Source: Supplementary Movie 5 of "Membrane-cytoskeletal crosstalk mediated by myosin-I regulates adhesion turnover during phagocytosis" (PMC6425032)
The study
The authors ask what two membrane- and actin-binding motors, myosin 1e and myosin 1f (myo1f), do when macrophages take up antibody-coated targets. They use a mouse macrophage line (RAW264.7) and primary mouse macrophages with or without these myosins.

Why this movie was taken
It is part of the work on where the myosins are located. In the "frustrated phagocytosis" assay, a cell meets flat glass coated with IgG, a target it cannot engulf, so the cell surface facing the target can be imaged. A live RAW264.7 macrophage expresses myo1f tagged with red fluorescent mScarlet; no drug treatment is stated. Top: DIC (transmitted light, whole cell). Bottom: TIRF of myo1f, which excites only fluorescence very close to the glass; the grey scale is inverted, so darker means more signal. The clock (minutes:seconds) runs from 00:00 to 03:15 over 40 frames, about 5 s apart if evenly spaced. Scale bar 10 µm.

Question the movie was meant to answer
Where is myo1f at the cell surface facing the IgG-coated glass, and how do its distribution and the cell's shape change over time, if at all?

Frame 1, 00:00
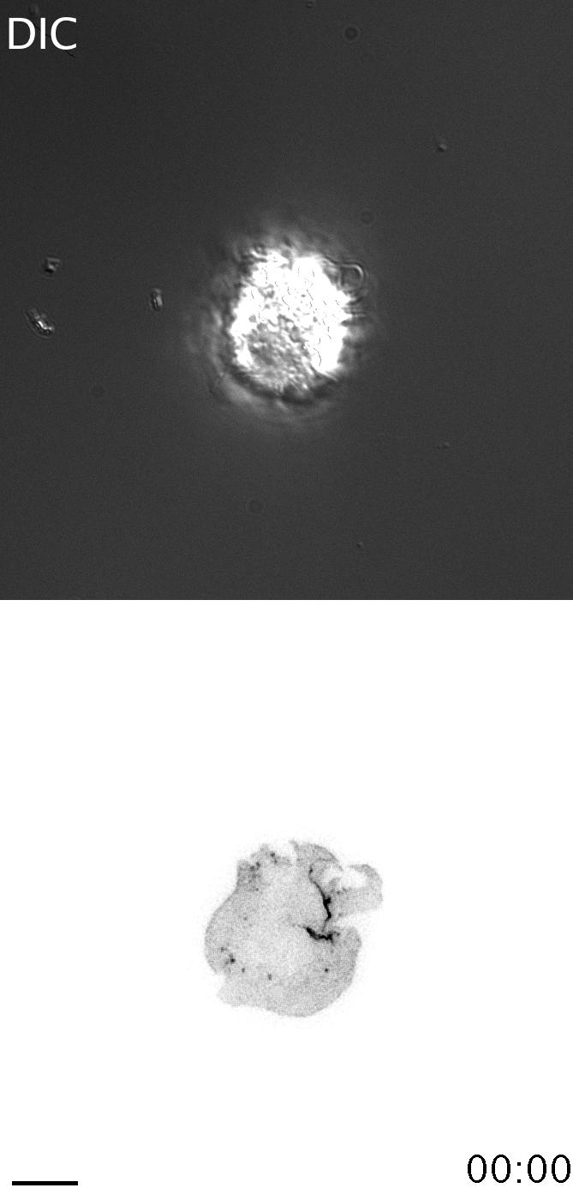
This RAW264.7 macrophage is trying to swallow a target that is far too large. In phagocytosis generally, Fcγ receptors bind IgG and signal through Src-family kinases and Syk, and branched actin pushes the membrane forward around the target; on flat glass, that cup opens out into a spreading footprint. Myo1f binds membrane lipids through its tail and actin through its motor head, so it could couple the two, influence membrane tension or help organise adhesions to the IgG. The movie asks where it sits as the contact develops.

The cell is already engaged: its thick, rounded body still stands high in DIC, but a thin skirt surrounds it and the contact is roughly 24 µm across. The contact edge is uneven, with notches and a side lobe, suggesting that protrusion is advancing locally rather than as one smooth ring. Myo1f lies faintly along the whole contact, somewhat weaker centrally, with small puncta mostly toward the periphery that could be early actin-rich adhesion sites. Its strongest enrichment is in two jagged lines beside the lobe and the cleft. These may mark a membrane fold or a seam between converging protrusions, though without an actin or membrane marker, true recruitment cannot be separated from locally dense membrane.

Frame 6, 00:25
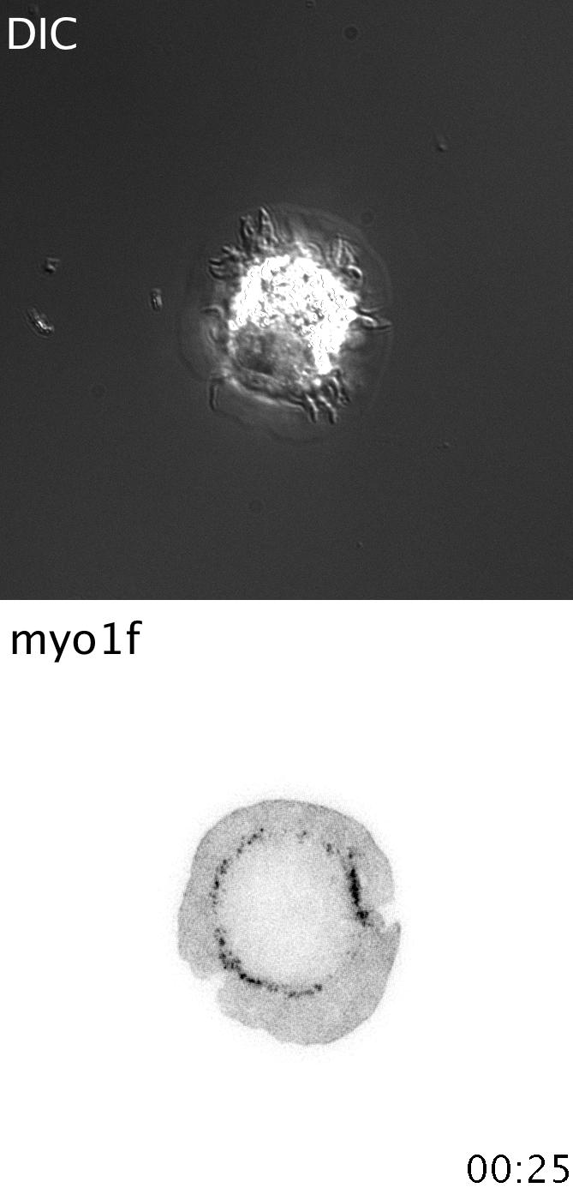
The macrophage is spreading fast over the IgG, and myo1f is reorganising from irregular lines into a ring of puncta. The contact grows from about 27 µm across, lobe included, to 34-37 µm. Its upper gaps fill within about 10-15 s and the side lobe merges into the sheet, leaving two notches. The bright lines break up into puncta as this happens, which fits a closing seam. By 00:20-00:25, however, myo1f is again dense there, now as a straight bar of crowded puncta beside the remaining notch, so the seam keeps or regains its enrichment after the lobes join.

By 00:10 the puncta trace a ring, which then widens and fills in unevenly. It trails the smooth leading edge by about 6 µm, at the border between the myo1f-containing outer band and the dimmer centre, while the edge itself is not enriched. Branched actin probably drives the edge, while myo1f concentrates behind it at actin-rich adhesion sites, perhaps podosome-like. The dim centre could mean less cortical myo1f or membrane lifted off the glass.

DIC now resolves a thin lamella, with finger-like folds near the ring, possibly a membrane reserve for spreading.

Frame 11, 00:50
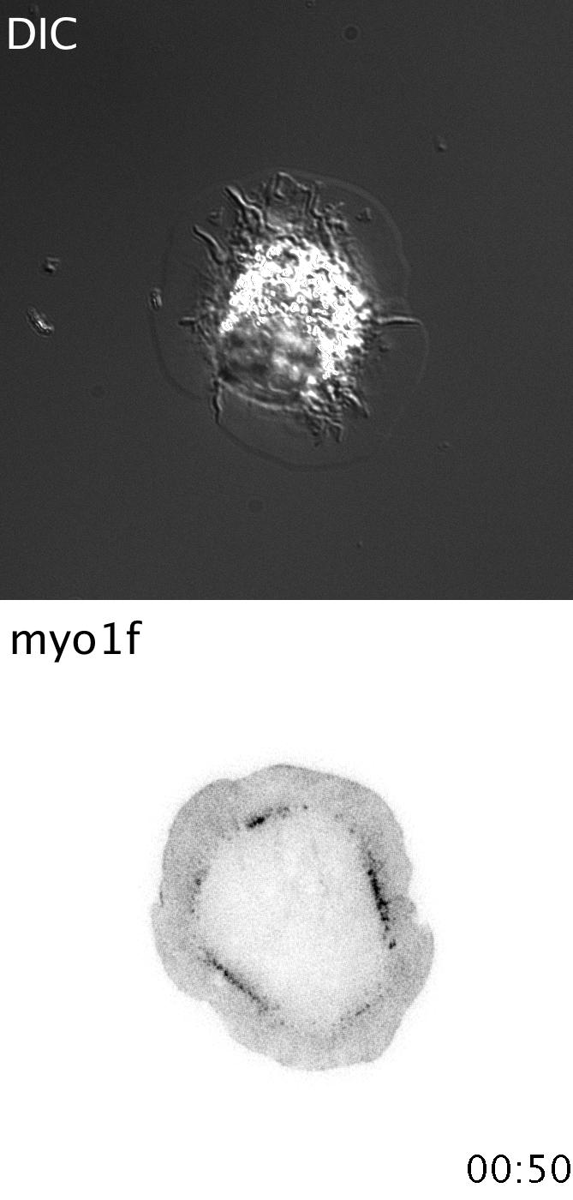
The macrophage keeps spreading at a nearly steady rate, and the myo1f zone travels outward with it. The contact grows from 34-37 µm to about 42-46 µm across, so the edge advances roughly 10 µm/min. The ring widens by a similar amount, so the puncta stay about 6-8 µm behind the edge while the dim centre expands. Adhesion sites anchored to IgG should not slide, so the ring probably moves by new puncta forming outward as inner ones dissolve, though single puncta cannot be followed at this interval.

Myo1f is densest in two straight segments, a bar on the right and the lower-left arc, which straightens into a line. Both lie where the edge advances least, about 2-3 µm in 25 s against about 5 µm elsewhere. A short dense segment also forms at the top, and the left side weakens. Straight segments suggest tension along an actin network linking the sites, perhaps from myosin 2, which is not imaged.

The lower-left notch seals, while the right one shrinks and leaves a thin myo1f line. DIC ridges lie over both, supporting membrane folded where lobes meet.

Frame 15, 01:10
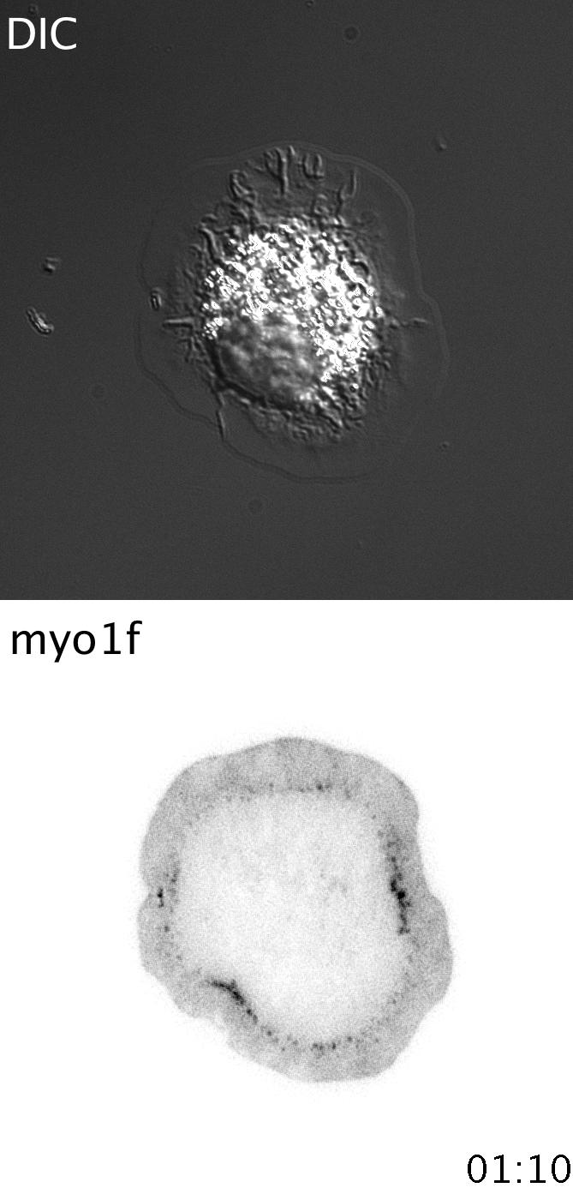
The macrophage is still spreading, but unevenly, and myo1f stays densest where the contact lags. The contact grows to about 47-52 µm across; the upper edge advances about 4 µm while the lower-left edge nearly stalls and a shallow notch is visible there, so that seam had not sealed lastingly. The right notch fills by about 01:05. Myo1f there is darkest around 01:00, where a spur joins the ring, then thins into puncta. Puncta also gather at a small indentation on the left.

At the fast upper edge, by contrast, the dense segment disperses into a sparse row, and the lower arc gains evenly spaced puncta. The straight lower-left segment now bows inward as its neighbours move out, suggesting local resistance or inward pull. Myo1f may accumulate there on strained, actin-rich adhesions, but folded membrane could also concentrate it.

In DIC, the long upper-left folds give way to shorter ridges, consistent with spreading drawing on a membrane reserve.

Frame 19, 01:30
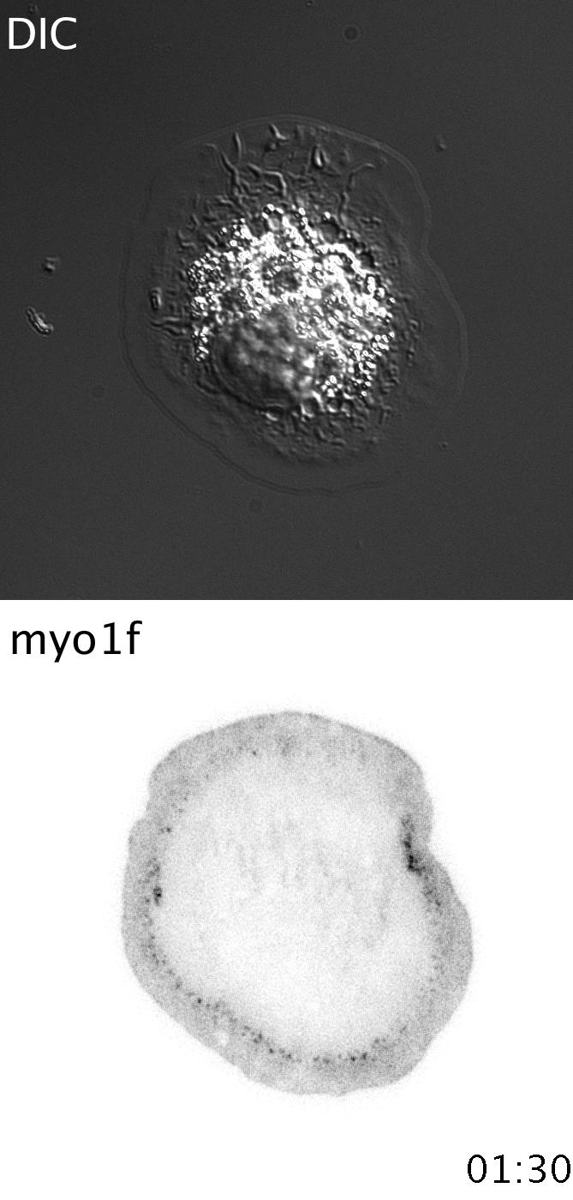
The macrophage keeps spreading, to about 53-58 µm across, while the lagging lower-left sector releases and a new lag develops on the right. The inward-bowed lower-left segment stays dense until about 01:15, then thins as the edge there advances. By 01:30 it is an arc of separate puncta, with only a small pale gap left in the outer band. The DIC ridge over this seam disappears too, consistent with a fold being drawn out or local tension relaxing.

On the right, the dense myo1f zone shortens beside a deepening indentation, so the earlier filling was not lasting. No obvious ridge overlies it now, which makes folding alone a weaker explanation. At the fast upper edge, myo1f stays diffuse with few puncta.

On the left, one punctum pair stays fixed for 20 s as the edge advances about 3 µm beyond it. It passes from the outer band into the ring line and weakens, supporting outward movement by turnover of anchored sites, probably adhesions.

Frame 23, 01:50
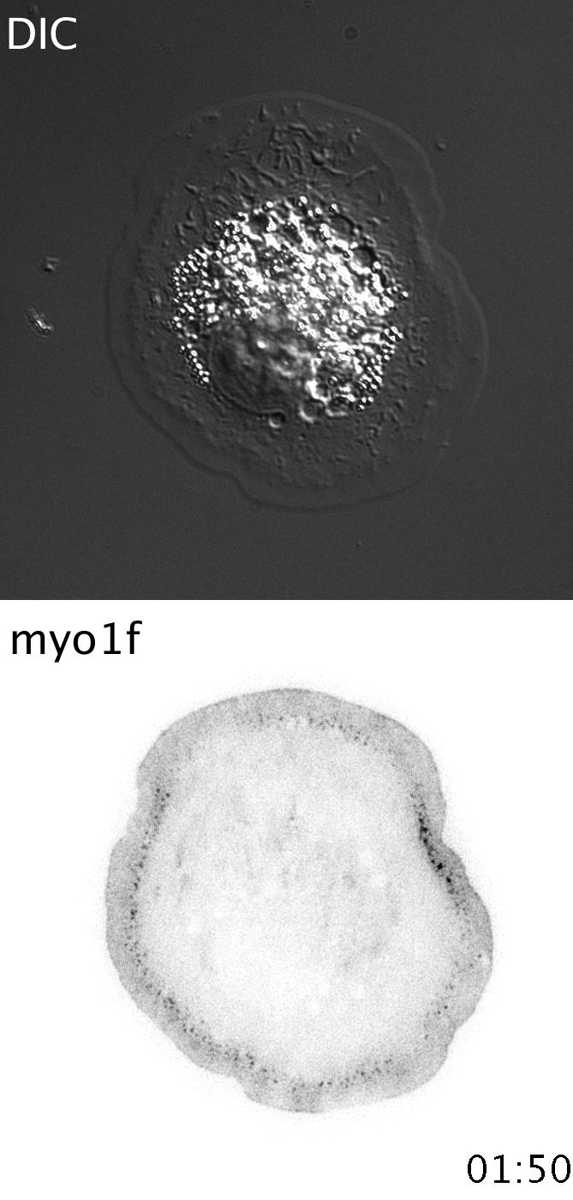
The macrophage keeps spreading, to about 58-64 µm across, and it now builds myo1f puncta around almost the whole contact. The main change is at the fast upper sector: myo1f there was diffuse, but from about 01:40 puncta appear along the inner border of the outer band and by 01:50 form a continuous row. The edge still advances about 3-4 µm in 20 s, so slow edges are not required for puncta, which qualifies my earlier link to lagging sectors. They probably mark adhesion sites maturing behind the protrusion.

The fixed pair on the left fades by 01:45-01:50 as the ring passes outward, again favouring turnover over sliding. On the right, the compact patch resolves into a longer, straighter row of strong puncta beside a shallower indentation, as though local strain is being shared among more sites.

In DIC, folds on the left largely vanish and those above shorten, consistent with further use of the membrane reserve.

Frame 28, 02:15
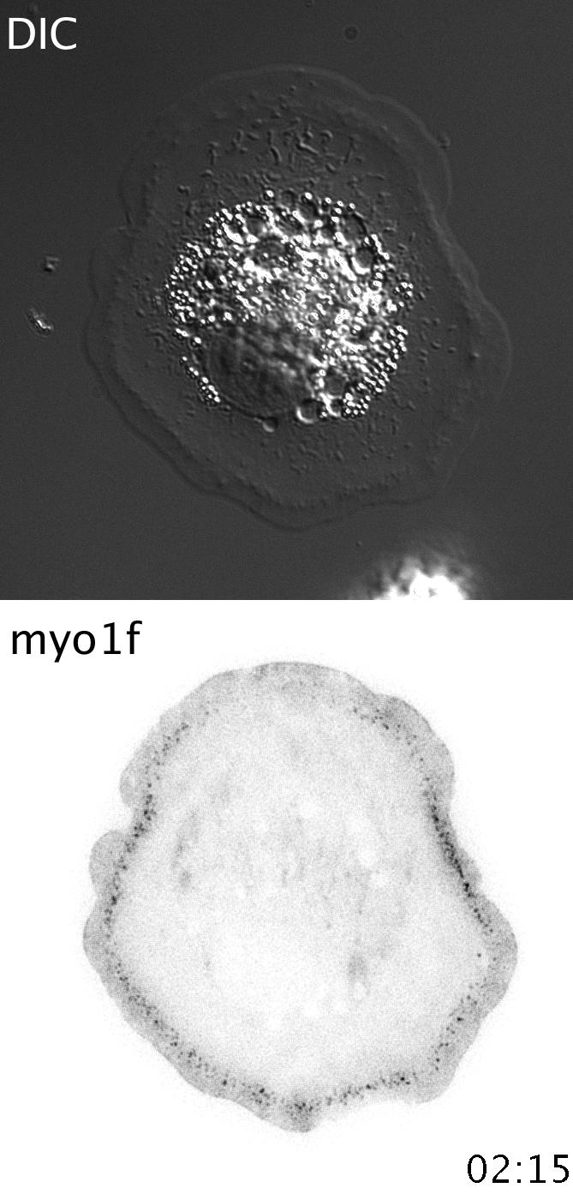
The macrophage keeps spreading but has begun to slow, to about 6 µm/min averaged around the edge, and its front is breaking into lobes. It reaches roughly 65-71 µm across; the apex still advances about 4 µm in 25 s. The left edge develops clefts from about 02:00, and a small cleft appears at the upper right by 02:10-02:15. Myo1f puncta flank these sites densely; at the upper right they strengthen by 02:05, before the cleft is obvious. Those sites could locally hold the edge back, or both could follow from rising tension.

The lower-right edge stalls by about 02:00. A second cell settles on the glass near it at 02:10, too late to have started the stall.

The new row of puncta at the top was short-lived: by 02:10 its middle is diffuse again. Elsewhere the ring becomes more polygonal, with long, nearly straight runs, suggesting sites linked by tensed actin, and lies only about 4 µm behind the edge, against 5 µm at 01:50. It has therefore gained on an edge that is still moving. DIC shows relief along much of it, so local membrane density could still contribute to the signal. The long upper folds are gone; the short bodies left there could be fold remnants or organelles.

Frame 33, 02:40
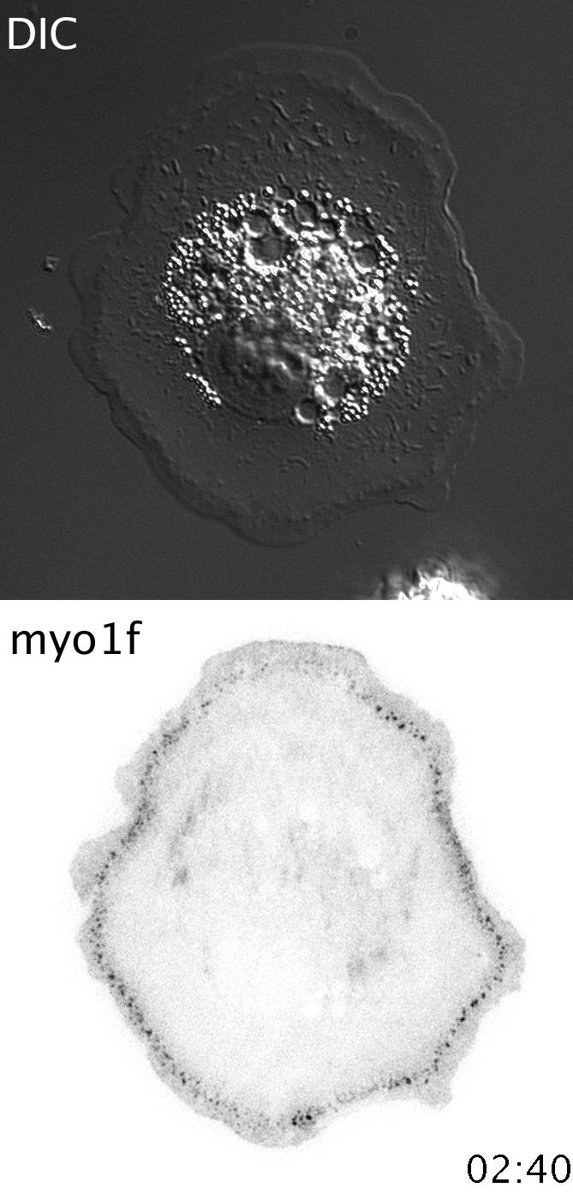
The macrophage's spreading slows sharply: its area gain falls from about 17 to 5 µm² per second, and the contact reaches about 69-76 µm across. The apex, lower-left and left lobe still advance, the apex at about 7 µm/min, but the upper-right shoulder, right flank and lower-right nearly stop. The myo1f ring keeps gaining on the edge and now lies about 3 µm behind it. At the shoulder, several puncta strengthen from about 02:25 and hold position until 02:40, consistent with anchored sites maturing where the front has stopped. Near the lower end, puncta tighten into a compact, strong cluster by about 02:35.

The once-dense right-flank row weakens by roughly a fifth, so stalling does not require sustained myo1f enrichment. DIC shows a sharp, bright margin there from about 02:30, suggesting that the edge is thickening or lifting off the glass, which would also remove it from TIRF. On the lower-left, myo1f resolves into a narrower chain of puncta.

Short rod-like bodies now occupy much of the lamella; many are probably mitochondria or other organelles moving into it. Clear vacuoles also stand out in the flattening body, one about 5 µm across, though their origin is not shown.

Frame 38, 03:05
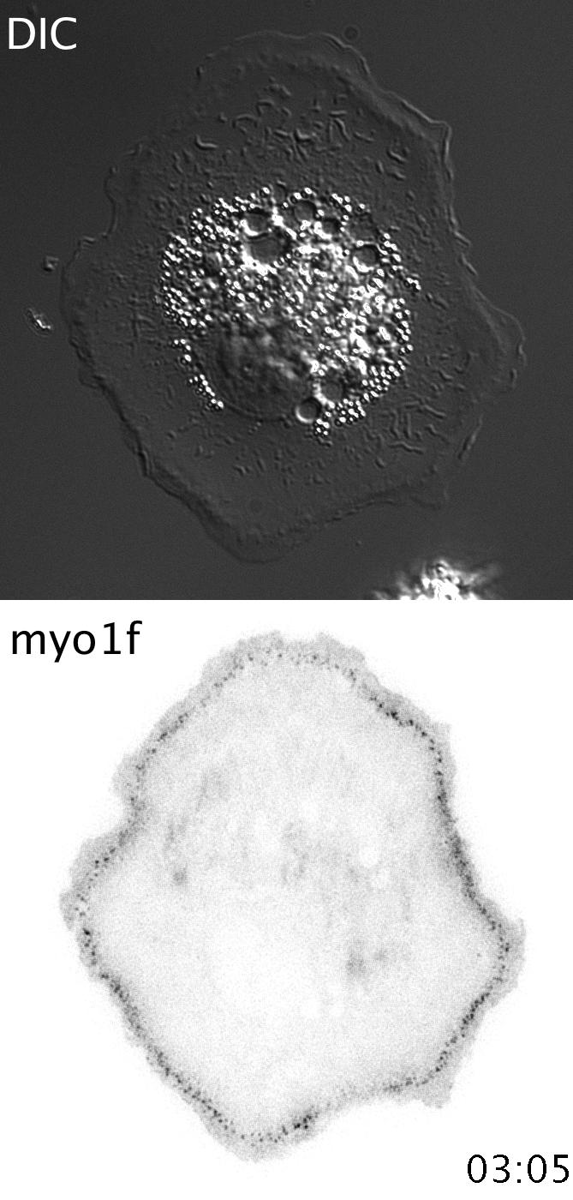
The macrophage is nearing the end of its expansion, with the myo1f ring close behind a stalling edge. The contact reaches about 70 by 80 µm. Growth is now confined to a few places: the left lobe pushes out about 3 µm in 25 s and the lower end nearly 2 µm, while the apex gains about 1 µm and stops by 02:55, and the flanks scarcely advance. The front is probably running short of membrane or meeting tension, though neither is measured here.

At the apex, the edge becomes scalloped from about 02:45-02:50 as puncta form a row behind it, and by 03:05 this row is continuous. On the left, the ring moves into the lobe and forms a corner. The outer band thins only slightly, so most of the ring's approach to the edge came while the front was still moving.

On the right flank, myo1f partly recovers after about 02:50 into a denser, more continuous band as the bright DIC margin fades. A raised edge settling back onto the glass could explain both. A similar sharp crease runs along the lower-left margin at 02:50-02:55 and softens by 03:05, so lifting or thickening of the stalled edge is probably transient and local.

The rods lengthen and curve in the lamella, further favouring mitochondria over folds.

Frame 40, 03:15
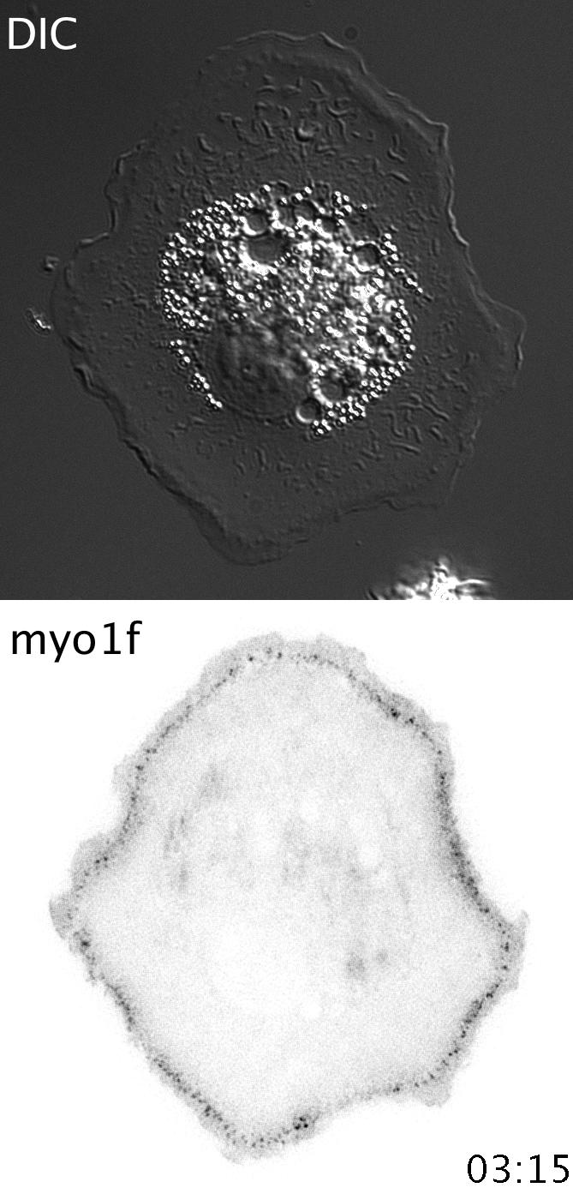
The macrophage has almost stopped expanding, and what protrusion remains is local. The left corner pushes out about 2 µm into a pointed tip, while the apex and lower end barely advance. The lower-left flank stays stalled: its myo1f outer band thins, and the DIC margin there is sharply creased again, perhaps because the edge is thickening or lifting. The pointed corners between inward-curving flanks suggest an edge under tension and held at discrete places.

Myo1f remains in a nearly continuous ring of puncta about 3 µm behind the edge. The compact cluster near the lower end persists without obvious further growth, while beside it separate puncta line the lower tip, so the ring is closed there too. The right-flank band stays dense.

Over the movie, then, myo1f travels outward with the spreading contact but concentrates behind the leading edge, most likely at short-lived, actin-rich adhesions to IgG. Whether it drives spreading, anchors membrane or follows actin cannot be decided from its location alone.

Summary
The macrophage treats IgG-coated glass as a target too large to engulf, so its phagocytic cup opens into a flat footprint. In phagocytosis generally, Fcγ receptor signalling drives branched actin at the rim; actin is not imaged here. At 00:00 the cell is rounded, its contact about 27 µm across including a side lobe, with myo1f strongest in jagged lines beside that lobe. By 00:25 the gaps have largely closed and myo1f forms a ring of puncta with a dense bar at the former seam. The contact reaches 42-46 µm at 00:50 and 58-64 µm at 01:50, while the body flattens and folds disappear. The ring moves outward behind the edge, probably because new sites form ahead of fading ones. From about 02:00 the front develops clefts and slows, and by 02:40 area gain has fallen about fivefold from its peak. By 03:15 the contact is about 72 by 80 µm and nearly static, with concave flanks and pointed corners. The ring gains on the edge from about 00:45, from roughly 7 to 3 µm behind it, mostly while the front is still moving, so the approach is not simply due to protrusion failing.

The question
Myo1f lies diffusely in the outer band of the contact and concentrates in a ring of puncta behind the leading edge, leaving the centre dim. The cell spreads about 2.7-fold in diameter, roughly sevenfold in area, from rounded to flat and angular, and the ring travels outward with it. The movie answers location and timing clearly for this cell: 00:00 shows irregular lines, 00:50 a patchy ring 6-7 µm behind the edge, 01:50 a nearly complete ring about 5 µm behind it, and 02:40-03:15 a ring about 3 µm behind it. It answers only partly what the puncta are. In another cell of the same study (Supplementary Movie 6), rim puncta of myo1f coincide with Fcγ receptor puncta, and in other work myo1e/f sit at the tips of actin "teeth" and podosomes in phagocytic cups [PMC8585483; PMC13142426, a preprint]; in this movie, podosome-like sites remain an inference. It does not show whether myo1f is needed for spreading.

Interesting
Myo1f puncta appear to renew rather than slide: one pair arose at the left indentation at about 01:05 and stayed within about 0.5 µm for 40 s while the edge moved some 5 µm beyond it, then faded. Around 02:00-02:25 most puncta hold still as the edge advances. The ring could be a travelling zone of adhesion assembly. Confidence is moderate, because puncta in the early, fast phase cannot be followed. Faster TIRF with actin and paxillin markers, plus photobleaching, would test this.

Long surface folds at 00:50 are mostly gone by 01:50, just before spreading slows from about 02:00. The cell may exhaust stored membrane, raising tension that stalls the front; in neutrophils, unwrinkling of the surface supplies membrane for spreading [PMC5575107]. Confidence is low to moderate, as later rods look like mitochondria. Membrane and mitochondrial dyes, tether-based tension measurements and exocytosis reporters would separate the possibilities.

Myo1f is often dense beside lagging edges, yet the right-flank row weakened during a stall and a row at the apex formed during advance. It may respond to local strain or membrane density rather than edge speed. Confidence is low. A membrane reference in TIRF, myosin 2 inhibition, and spreading of myo1e/f-deficient cells with rescue by motor or tail mutants would help.

